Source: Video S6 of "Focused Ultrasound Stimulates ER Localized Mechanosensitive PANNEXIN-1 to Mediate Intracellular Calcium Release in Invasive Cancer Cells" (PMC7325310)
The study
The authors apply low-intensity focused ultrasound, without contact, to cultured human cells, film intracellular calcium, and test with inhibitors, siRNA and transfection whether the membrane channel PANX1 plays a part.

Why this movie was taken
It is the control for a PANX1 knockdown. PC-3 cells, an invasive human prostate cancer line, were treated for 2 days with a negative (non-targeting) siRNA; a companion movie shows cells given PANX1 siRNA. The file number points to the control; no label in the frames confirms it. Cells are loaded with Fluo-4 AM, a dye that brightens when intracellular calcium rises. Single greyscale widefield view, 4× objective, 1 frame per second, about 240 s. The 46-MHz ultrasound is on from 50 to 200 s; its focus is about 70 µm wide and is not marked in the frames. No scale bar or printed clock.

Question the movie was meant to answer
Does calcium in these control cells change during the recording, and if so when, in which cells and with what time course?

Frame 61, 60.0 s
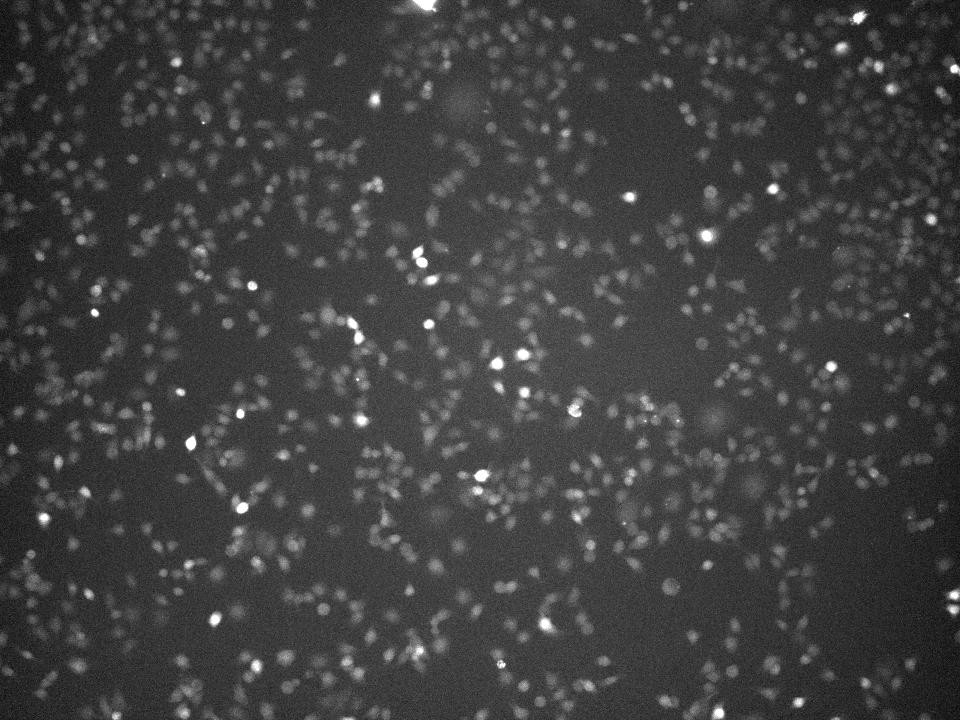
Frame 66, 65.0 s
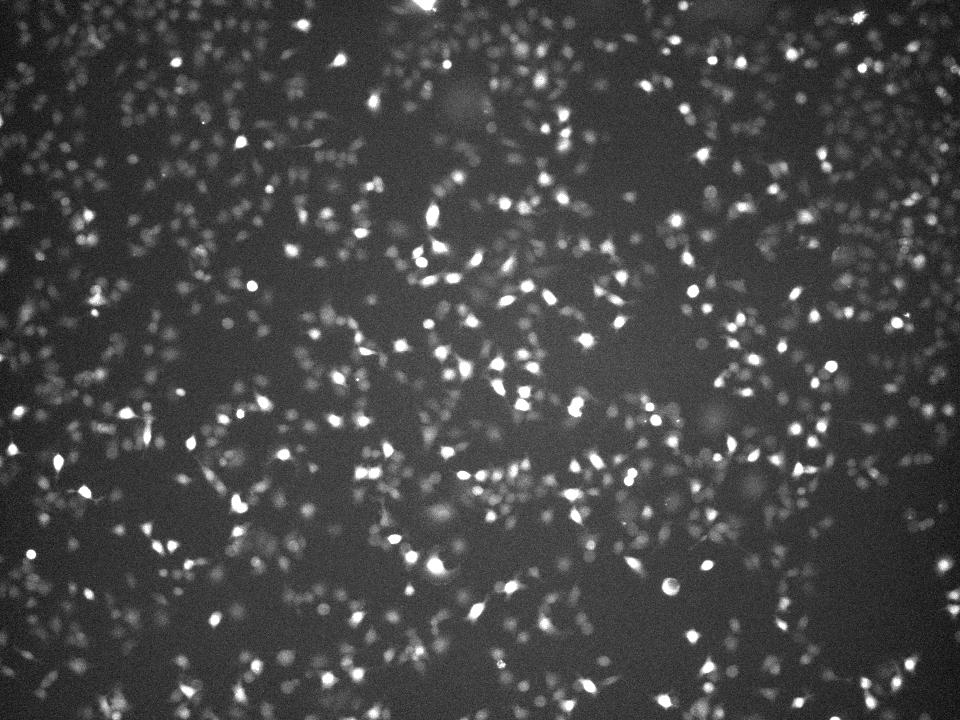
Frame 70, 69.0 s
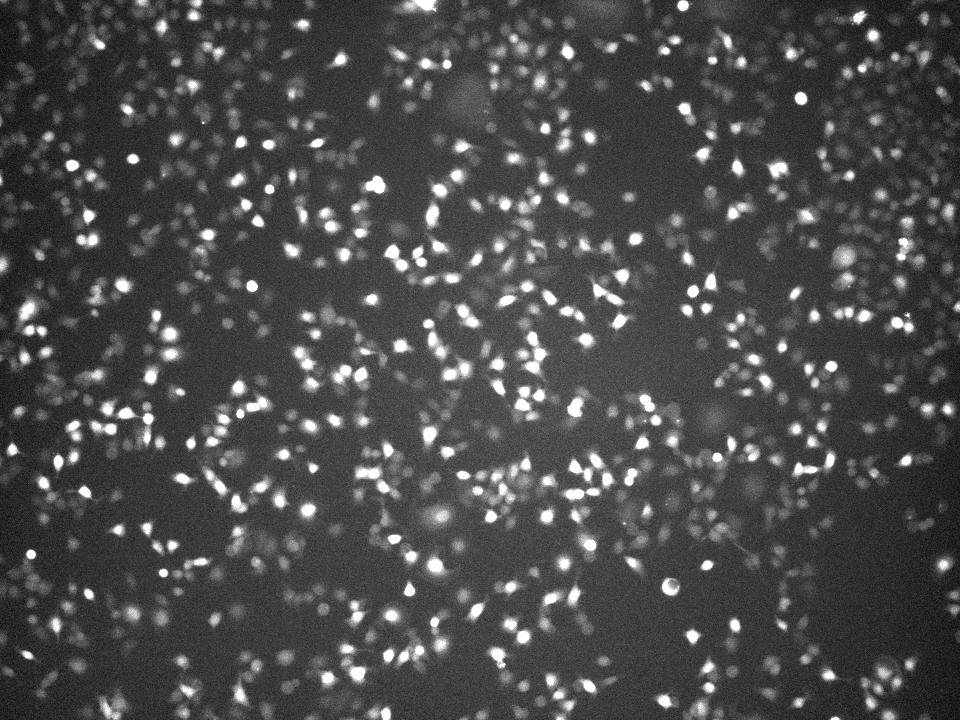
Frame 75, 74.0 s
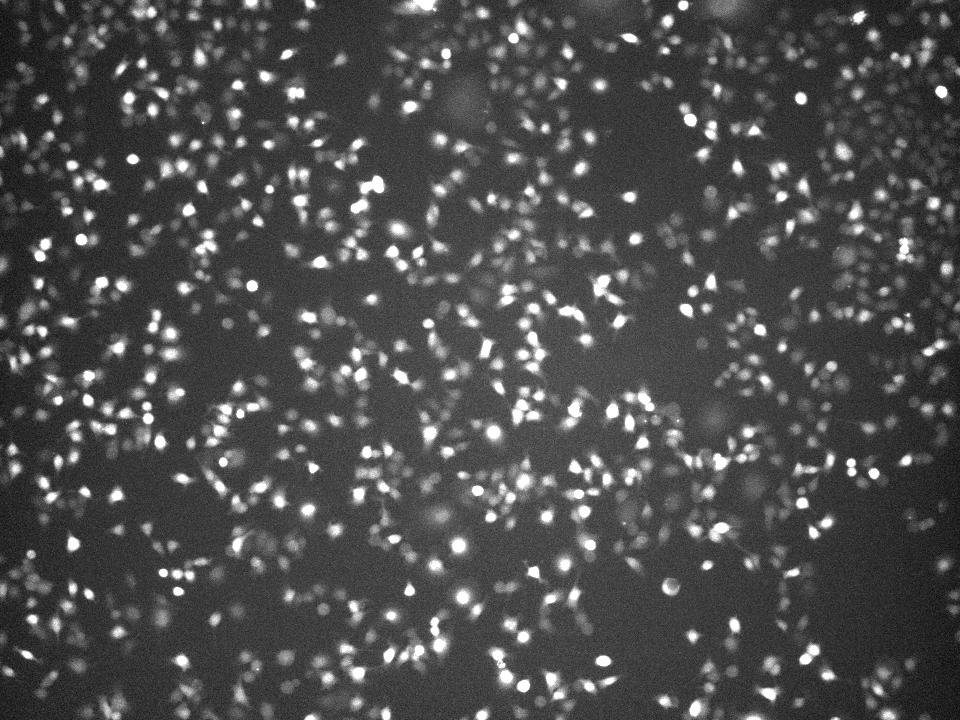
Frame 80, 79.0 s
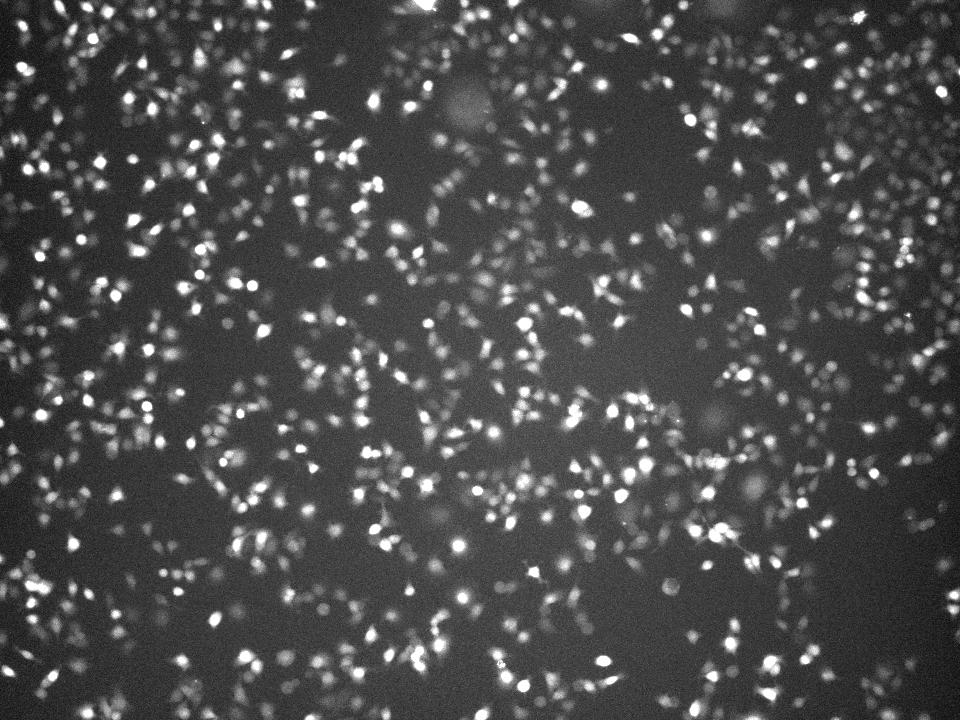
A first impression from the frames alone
One chain fires repeatedly in the same order with lags of about 3-10 s, too slow for the 1-3 s neighbour test. Seen in the sampled close-ups: the upper chain cells are bright at 60-61 s and the next one down at 65 s. In a second round, the small cell touching the large cell is bright by 79-82 s, the large cell and the next chain cell rise by 85 s, the following one is bright by 89 s, and the lowest by about 96 s. Later the upper cells are bright at 120-123 s and lower ones at 130-137 s; the top cell alone is brightest at 159 s, with its neighbour brightest at 164 s. At 198 s three are bright together, so the order is not strict. Inference: a slow contact or ATP relay could exist in a few physically linked cells and be missed by a population test restricted to 1-3 s. Similar but offset periods would look the same.

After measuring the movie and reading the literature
One touching cell pair, not a slow relay
In one movie, two neighbouring cancer cells flash together five times, one always about 1-3 seconds before the other, but the rest of the supposed chain keeps no fixed delay and touching cells in general show no excess of slow 3-15 second delays.

Tests with a gap-junction blocker, an ATP scavenger or dye transfer are missing and cannot be run on a movie, so what follows is timing; causes are inferred. One result also went against me: touching cells in this movie keep the same firing order more often than chance, 59 of 93 resolved pairs (p 0.002), and 49 of 78 slow pairs (p 0.006). It does not appear in Videos 1 and 3 and remains unexplained.

The first reader thought one chain of prostate cancer cells passed each calcium burst down the line with lags of 3-10 s. The bursts are real; the field is still and noise is far below the spikes. At full rate the chain comes apart. The top two cells, A and B, fire five times in the same order, 0.9 to 2.6 s apart, although the wait between rounds varies from 27 to 41 s. That is fast, not slow. The third cell follows B by 3, 9 and 16 s, skips a round and then leads by 3 s; 38 of 80 four-spike cells, including it, do as well. The small cell and C2 fire once, and two lower cells fire out of turn.

A fixed relay should leave an excess of slow lags among touching cells. Among 847 close pairs the 3-10 s rate is 0.98 of the distant rate (0.90-1.05), and Videos 1 and 3 show no excess. Planted relays in 10% of pairs were always seen, in 5% usually, in 3% seldom, so a few relays could hide. Lags in touching pairs are no steadier than chance. The order bias may therefore reflect neighbours with lasting differences in period, or weak coupling; I cannot tell which.

A and B stand apart: two bodies with a dark gap, each switching on nearly as a unit. They are 1 of 20 ordered touching pairs that meet the locking rule; 1 of 22,432 distant ordered pairs does in this movie, 5 of 34,100 in Video 1 and none of 8,420 in Video 3. A looser rule shows no enrichment. A link is probable, but it is one pair chosen afterwards, and a single long cell is not excluded at 4x.

The paper explains spread by released ATP; its earlier work tested waves, not pairs, against gap junctions. PC-3 cells do share dye, and leader-follower order is known in coupled cells. Figures 1-4, 7, 9 and S3-S5 show no neighbour timing. The slow relay is not supported; the fast pair is one modest case.

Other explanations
1. Slow contact/ATP relay or weak coupling in a few touching pairs (~15%). For: the same-order bias above; round 1 runs A, B, C; a relay in 3-5% of pairs could be missed. Against: no fixed lag, no lag excess, not in two other movies.
2. A and B are two ends of one long cell (~20% for that pair). For: the other locked near pair here (390,500) is unresolved and looks like one cell, as do three more close 'pairs'. Against: dark gap, step-like onset, B decays later, lag varies.
3. A-B chance (~15%). For: picked after the fact; shared local drive not in the null; distant pairs also lock by the same rule, 5 of 34,100 in Video_1 and 0 of 8,420 in Video_3; with a looser rule (75% of spikes within 3 s) touching pairs are not enriched, 1 of 12 vs 24 of 325. Against: 1 of 22,432 in this movie, irregular intervals tracked.
4. Light spill (<3%): dark valley between two near-ceiling cells.
5. Imaging artefact (<2%): no drift or repeats; one small flicker at 158 s.

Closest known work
Nearest: PMC5545605 (opened by keyword). Same group, PC-3, ultrasound, oscillations; wave persists in freshly seeded cells without gap junctions and crosses a scraped gap. No pair timing in the passages read.
PMC4484482 (opened by keyword): PC-3 express Cx43 and pass calcein to neighbours, seen from 1 h. Makes A-B coupling plausible; no calcium timing seen.
PMC5226819 (opened by keyword): model of gap-junction coupling and phase waves led by a sensitive initiator; cites studies of connected hepatocytes. Same leader-follower idea, other cells.
PMC2857883 (opened by keyword): ATP-dependent wave in A549 and PC3 after scraping; gap-junction block tested in A549. No fixed-lag pairs seen.
PMC5640625 (abstract only): astrocyte waves, gap junction near, ATP far.
Left as new: only one PC-3 pair locked leader-to-follower over five ultrasound-evoked spikes.

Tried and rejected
- Earlier versions of the order test: 10-18 px 0.56 vs null 0.41-0.42 (p<0.005); slow pairs p 0.005-0.12 depending on clustering and matching. I first blamed split cells; removing them strengthened the bias, so that explanation is rejected.
- Small further hits against me: Video_3 10-18 px pairs in the same order for >=3 rounds, 4 vs 1.7 expected, p 0.04; Video_3 25-40 px p 0.025; main 25-40 px p 0.03-0.05.
- Near-pair 3-10 s rates slightly BELOW distant in Video_1 (0.92, 0.84-0.99) and Video_3 (0.91, 0.83-1.00): not an excess; unexplained.
- Fixed slow lag in near pairs with >=4 spikes each: 1 of 15 here vs 5 of 325 distant; 0 of 22 and 0 of 20 elsewhere. One case cannot decide.
- Video_1 lag excess after 100 s: a bright object crossing the field, probably debris, removed; it shows the test sees a moving front.
- Video_3 zero-lag excess, most likely a light change after 220 s; events after 215 s excluded.
- Sub-1 s excess at 6-12 px: mainly split single cells.

